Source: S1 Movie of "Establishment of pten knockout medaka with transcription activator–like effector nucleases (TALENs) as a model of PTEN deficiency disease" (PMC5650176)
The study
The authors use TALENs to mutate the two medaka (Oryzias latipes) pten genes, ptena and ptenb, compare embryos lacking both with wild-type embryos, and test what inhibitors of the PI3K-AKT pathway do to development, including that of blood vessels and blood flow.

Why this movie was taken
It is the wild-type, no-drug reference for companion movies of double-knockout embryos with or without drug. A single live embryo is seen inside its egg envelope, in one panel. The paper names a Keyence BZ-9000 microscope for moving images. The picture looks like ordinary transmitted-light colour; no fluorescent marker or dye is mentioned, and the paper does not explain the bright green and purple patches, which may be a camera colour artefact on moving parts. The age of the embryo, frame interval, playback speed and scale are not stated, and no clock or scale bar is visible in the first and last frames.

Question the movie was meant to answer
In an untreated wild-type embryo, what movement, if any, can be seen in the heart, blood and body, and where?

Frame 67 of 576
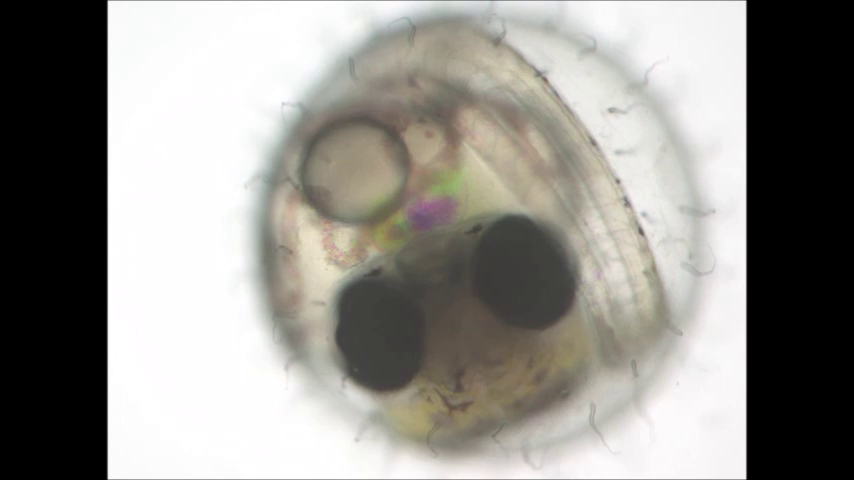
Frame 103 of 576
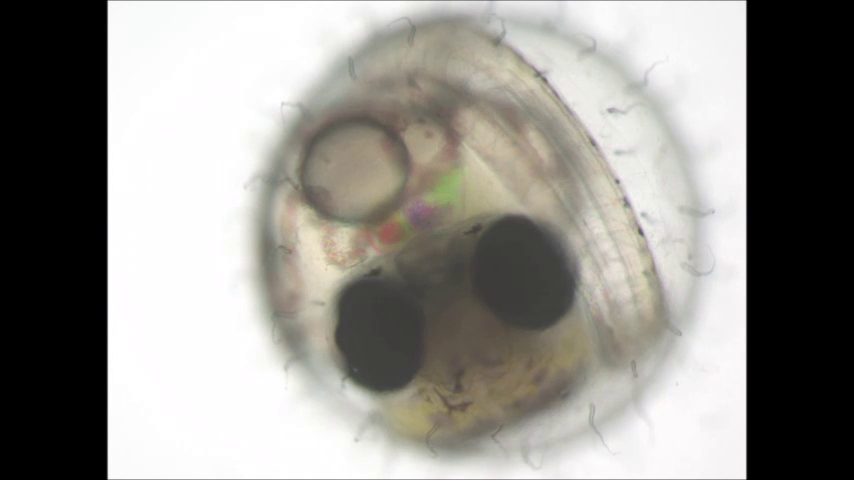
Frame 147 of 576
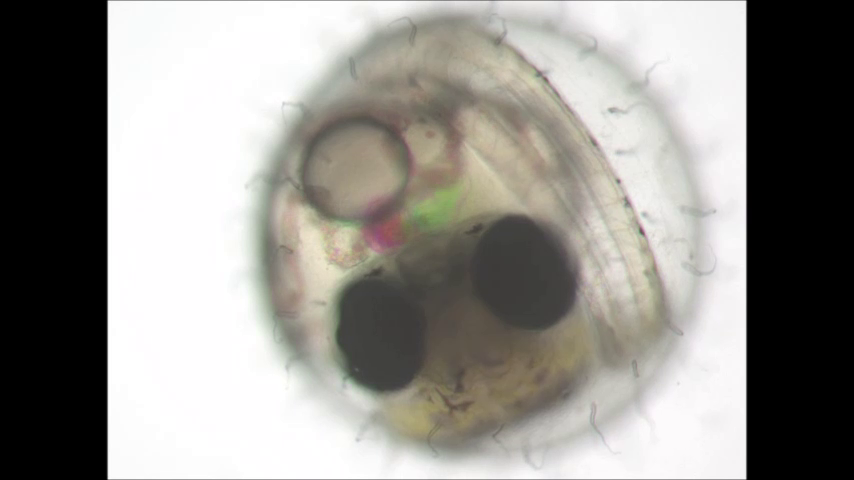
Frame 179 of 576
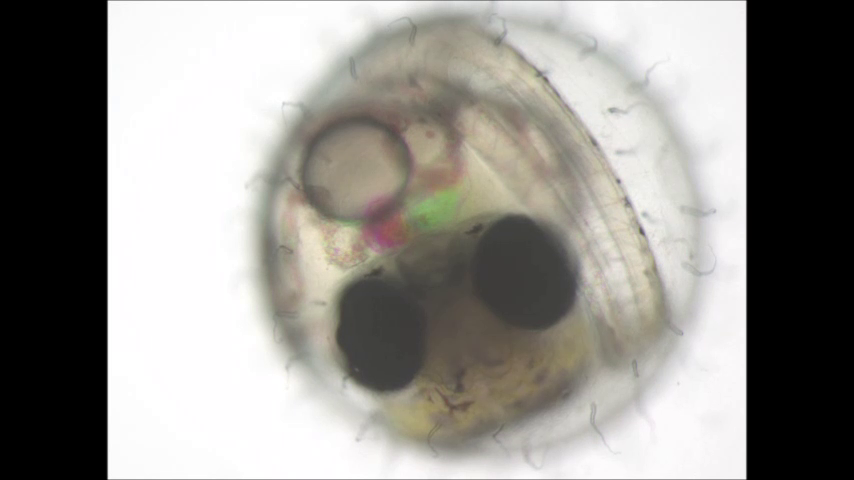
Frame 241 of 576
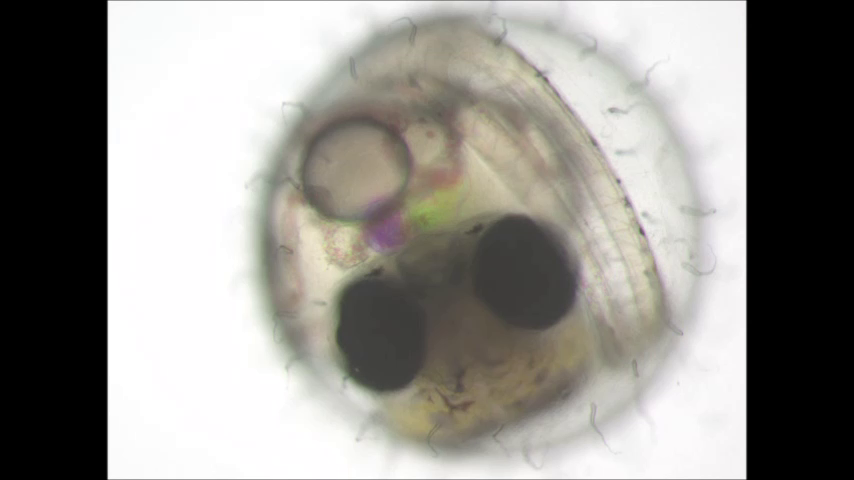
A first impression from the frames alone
The order in which the colours reach one heart state could reveal the true direction of the beat. Seen in the channel readings: the yolk-vein-side chamber is full in blue near 22-58, in green from about 127, in red near 236-273, in blue again near 366-406 and in green again by 508. The order is blue, green, red, repeating, at roughly equal offsets. Inference: evenly spaced successive colour exposures would give offsets of a third if one whole colour cycle lasts close to one beat, or any number of beats not divisible by three. If the camera exposes red, then green, then blue, with a colour cycle slightly longer than one beat, blue leads in phase and should reach each state first, so the file would run forward through the beat. Reversing the exposure order, or two beats per colour cycle, would reverse that conclusion. The artefact may therefore contain the answer to which way the blood moves.

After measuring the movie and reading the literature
Colour lag hints heart movie plays backwards
The coloured patches on this fish heart are one slowly strobed beat seen a third of a cycle apart in blue, green and red; if this movie was filmed like its companions its visible beat plays backwards, but the movie's own irregular timing cannot prove that.

The test that would settle direction fails in this movie: S1's colour channels are refreshed in no fixed order. Only 14 of 35 refreshes fit the order used in the companion movies, which is chance. What follows about direction is therefore borrowed.

The observation itself holds. The heart seems to change colour rather than beat. Taken one colour at a time, one chamber fills as the other empties, slowly, in 3 of 3 channels. All colours go round the same loop of shapes in the same sense, but blue leads green by 0.34 of a cycle, green leads red by 0.34, and red leads the next blue by 0.32. One apparent cycle lasts about 391 file frames, so only about one and a half are seen.

Even lags are expected if the camera takes one colour after another and its whole colour cycle lasts close to one beat. The companions show such a camera. In 4 of 4 embryo movies single channels are renewed in the order red, blue, green, with a full set every 24.29 frames, about 0.4 s if the file is 60 frames per second, in line with the paper's 0.4 s snapshots. As a control I fitted each colour separately, assuming no order. In 3 of 4 hearts (S3, S8, S10) the lags between colours came out close to those predicted from the refresh order and 1.19, 1.16 and 0.91 beats per cycle; S4 gave no usable rhythm. S10 shows the same blue, green, red file order as S1; S3 and S8 show the other.

The first reader assumed red, green, blue and concluded that the film runs forward. With the measured order, slightly under one beat per cycle gives S1's lag order and reversed motion; about two beats would make it forward. At 0.4 s two beats is implausibly fast for medaka, but S1's own cycle length is unknown. The colour lag cannot separate these solutions without that clock. Chamber anatomy does not decide either, because atrium and ventricle could not be told apart.

The paper reports none of this in its text or in the figures and supplements examined. Colour-coded time sampling of a beating fish heart, and the warning about strobed motion, are published. This is a camera artefact, well explained in kind, with a practical caution: do not read flow direction from the heart in S1. I put reversed playback at 0.5.

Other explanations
1. S1 runs forward: needs R,G,B order at about one beat, or R,B,G at about two beats per colour cycle. Two beats in 0.4 s is near 290 beats/min, against 117 at 26 C in PMC3936829, but S1's cycle length is unknown and could be longer. About 0.25. Against 'just under one beat' as a rule: 2 of 3 companion hearts run just over one beat.
2. S1 was retimed or lost frames so badly that direction is lost. For: irregular refreshes. Against: three smooth, parallel phase tracks with even thirds. About 0.25.
3. Real colour change or compression bleed: rejected, because separate channels show different chambers full at the same moment.
4. Drifting heart rate alone: would not give three equal lags, but only about 1.5 cycles are sampled.
5. Anatomy: in file order the blood in A lies near B when A empties (green x about 396) and more centrally when A fills (387-390). This reads as A to B forwards or B to A backwards; I could not identify atrium and ventricle, so it does not decide.

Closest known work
PMC7720908 (opened), the nearest: timed red, green and blue light with an RGB camera to reduce aliasing in zebrafish heart films, with the warning that strobed motion may not be the true sequence. Same: colours carry different time samples of one beating heart; aliasing misleads. Different: designed illumination with known timing. What is left as new is only the accidental case: reading heart rate and possible reversal from the colour lag of these published medaka movies. PMC3936829 (opened): high-speed medaka heart imaging, 116-117.5 beats/min at 26 C; plausibility only. PMC9178357 (abstract): frame rate and Nyquist limit for cilia. PMC7005164 and PMC11630063 (abstracts): automated medaka heartbeat counting.

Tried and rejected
Against the reading: S1 joint phase fit below null (0.42 vs 0.48); S1 refresh order at chance (14/35); no fixed colour period in S1, where the same search found R,B,G at 24.3 frames in all 4 companions; S4's heart box at or barely above null with unusable lags (0.089 vs 0.09; 0.20 vs 0.18, coherence 0.1-0.4); in S3, S8 and S10 the wrong order R,G,B fits the joint model only a little worse (R2 0.318, 0.476, 0.449 against 0.356, 0.508, 0.464), so the order rests on the refresh log, not on that fit; 2 of 3 companion hearts run over, not under, one beat per cycle. Whole-frame spectra were spoiled by borders and drift and replaced by heart boxes. Keyframes every 60 frames and an 89-frame encoder step were removed. The file rate of 60 fps is inferred. A check failed on a code error and was rerun as a check.

